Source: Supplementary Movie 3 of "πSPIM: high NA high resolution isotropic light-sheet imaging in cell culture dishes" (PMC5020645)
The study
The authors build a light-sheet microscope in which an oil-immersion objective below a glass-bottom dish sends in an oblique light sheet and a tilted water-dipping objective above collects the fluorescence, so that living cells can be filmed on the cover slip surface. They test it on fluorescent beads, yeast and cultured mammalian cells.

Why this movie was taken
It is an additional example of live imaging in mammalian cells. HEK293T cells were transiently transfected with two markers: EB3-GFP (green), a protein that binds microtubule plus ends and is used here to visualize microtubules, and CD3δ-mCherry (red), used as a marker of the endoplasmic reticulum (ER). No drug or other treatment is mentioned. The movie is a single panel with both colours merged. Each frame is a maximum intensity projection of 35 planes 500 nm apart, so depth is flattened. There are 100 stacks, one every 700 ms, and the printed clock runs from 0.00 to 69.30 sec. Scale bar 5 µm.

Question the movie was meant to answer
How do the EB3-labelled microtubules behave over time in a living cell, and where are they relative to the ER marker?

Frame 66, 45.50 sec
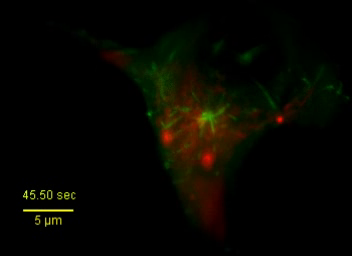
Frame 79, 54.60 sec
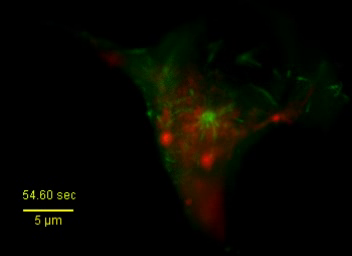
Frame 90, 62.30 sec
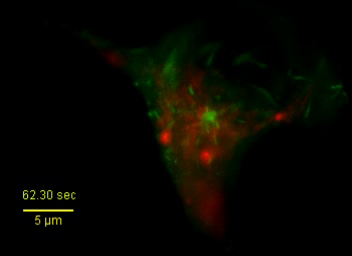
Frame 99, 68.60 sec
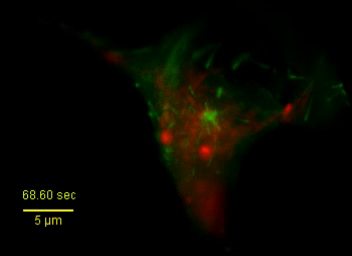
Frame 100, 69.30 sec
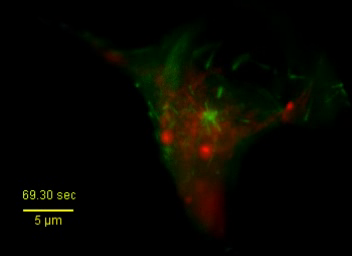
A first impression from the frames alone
A long-stationary CD3δ body starts moving toward the centrosome as an EB3 tip crosses it. Seen: for most of the movie this body only wobbles. From about frame 80 an EB3 rod from the aster overlaps it and passes outward, and from about frames 85-88 the body moves roughly 1 µm toward the centrosome by the end, opposite to the tip. Known: in other cells, growing plus ends carrying dynactin can capture cargo, after which dynein carries it inward along the same microtubule. Inference: the passing tip may have supplied the track that started the transport. The earlier notes used the opposite directions only to exclude pushing; the match in timing suggests search and capture. This is one event in projection, so coincidence is possible.

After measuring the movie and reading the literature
ER-marker body moves inward as microtubule tip passes
In one cell, one round body carrying an ER marker, nearly still for most of a minute, abruptly moved about 1 micrometre toward the microtubule centre as a growing microtubule tip passed its edge, but its path drifted away from that microtubule, and whether the tip caused the move was not tested.

What this film cannot test comes first: whether tip and body touch in depth, and whether dynein or dynactin is involved. There is one large event, in one body of one cell. The track test that could be run came out against the suggested cause.

The observation is confirmed. A bright CD3δ-mCherry body about 1 µm across sits 4.1-4.6 µm from the centrosome for 60 s, apart from one small inward step at frames 12-20. Between frames 86 and 87 it departs and covers 1.06 µm in 9.8 s, within 11° of the centrosome direction. Its fastest five frames reach 0.18 µm/s, about twice anything earlier. Nearby ER, cell tail and centrosome hardly move. An EB3 rod reaches the body's edge at frames 76-79, grows outward at about 0.08 µm/s, and its leading end passes the body-centre level at frames 84-86.

If this microtubule were the track, the body should stay beside it. Instead the gap between body centre and rod line grows from about 0.3 µm before onset to 0.5 µm by frame 90 and 0.84 µm by frame 100, with the body's radius about 0.5 µm. Projection can hide such a gap but not create it. A short ride in the first 2-3 s is still possible, and the upstream lattice is extrapolated.

The timing is suggestive but cheap. EB3 signal was near for 8 of 8 inward onsets of three bodies, yet it is near them in 63%, 100% and 86% of all frames, so chance would give this about one time in seven. Velocity follows rod presence weakly in one body (r=0.35, p=0.03) and not in the other two. Contact also precedes motion by 5-7 s. Another tip passing on the left at frames 61-79 stayed 0.8-0.9 µm from the centre, so it counts neither way.

The body is drawn out at its outward end before leaving and rounds up within two frames, leaving a faint thread. Release of an outward tether may have set the moment, though similar elongation at frames 56-58 ended without it.

The likeliest account is ordinary centrosome-directed pulling on a track not resolved here. The motor is inferred. The nearest paper opened, on frog egg extract, already reports ER starting to move as growing microtubules reach it and dynein-dependent inward bursts. The source paper does not describe this event. What would be new is a single CD3δ body in a mammalian cell, unproven as to cause.

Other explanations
(1) Search and capture on the visible microtubule (first reader): about 20%. FOR: timing and opposite directions, 1 of 1 large event; velocity-rod correlation for this body r=0.35, circular-shift p=0.03. AGAINST: diverging path; edge contact from frames 76-79 precedes motion by 5-7 s; the correlation is absent in 2 of 3 bodies (left r=-0.05, p=0.63; right r=0.09, p=0.31) and is equally high at lags of ±5 frames. The left-side tip at frames 61-79 passes 0.8-0.9 µm from this body's centre, so it did not touch and is not a fair negative. (2) Release of an outward membrane tether under existing inward pull: about 20%, may combine with the main account. FOR: tapered elongation, rounding within 1-2 frames at onset, faint trailing thread. AGAINST: motion continues about 10 s at about 0.1 µm/s instead of a decaying recoil; elongation of about 1.2-1.26 at frames 1-2 and 56-58 had no release; thread is faint. (3) z movement or change of brightest lobe in projection: about 8%. FOR: peak red 183 at frame 86, 217 at 88. AGAINST: steady 14-frame path; mean integrated red 13,559 before and 13,785 after. (4) Drift or bulk flow: about 2%, neighbours nearly still. (5) Pushing by the growing rod: wrong direction.

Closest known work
NEAREST, opened (passages): PMC7759381, Xenopus egg extract asters. Same: ER started to move when microtubules shown by growing +TIPs first grew into it, and ER and other organelles made a dynein-dependent burst toward the microtubule centre at the growing aster periphery, then mostly halted. Different: egg extract, bulk ER and acidic organelles, dynein inhibited as a test; here one body, one HEK293T cell, tip already mid-cell, no perturbation. Opened (passages): PMC3712912, p150Glued promotes dynein-driven transport initiation from plus ends in distal axons; its microtubule-binding end is described as dispensable for organelle localization and vesicle motility in non-neuronal cells. Opened (passages): PMC7090928, growing tips with EB and a membrane partner pull membranes without motors; here cargo moves opposite to the tip. Abstract only: PMC7649786 (dynein at plus ends meets cargo) and PMC12820607 (CLIP170-dynactin). Not openable: PMC2173134, PMC3347924, PMC2064022. What is left as new: at most a single CD3δ-labelled body in a mammalian cell.

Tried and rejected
Drift, frozen frames, centrosome moving to the body, pushing. An earlier rod fit mixed in another ray at rows 144-148 from frame 89; refitted without it, the divergence stayed. The left tip at frames 58-82 was first taken as a negative control, then dropped because it passed 0.8-0.9 µm away. Rod-velocity test: weakly positive in 1 of 3 bodies. Green texture inside the red body is a codec pattern, so rod position was read at and beyond the edge.

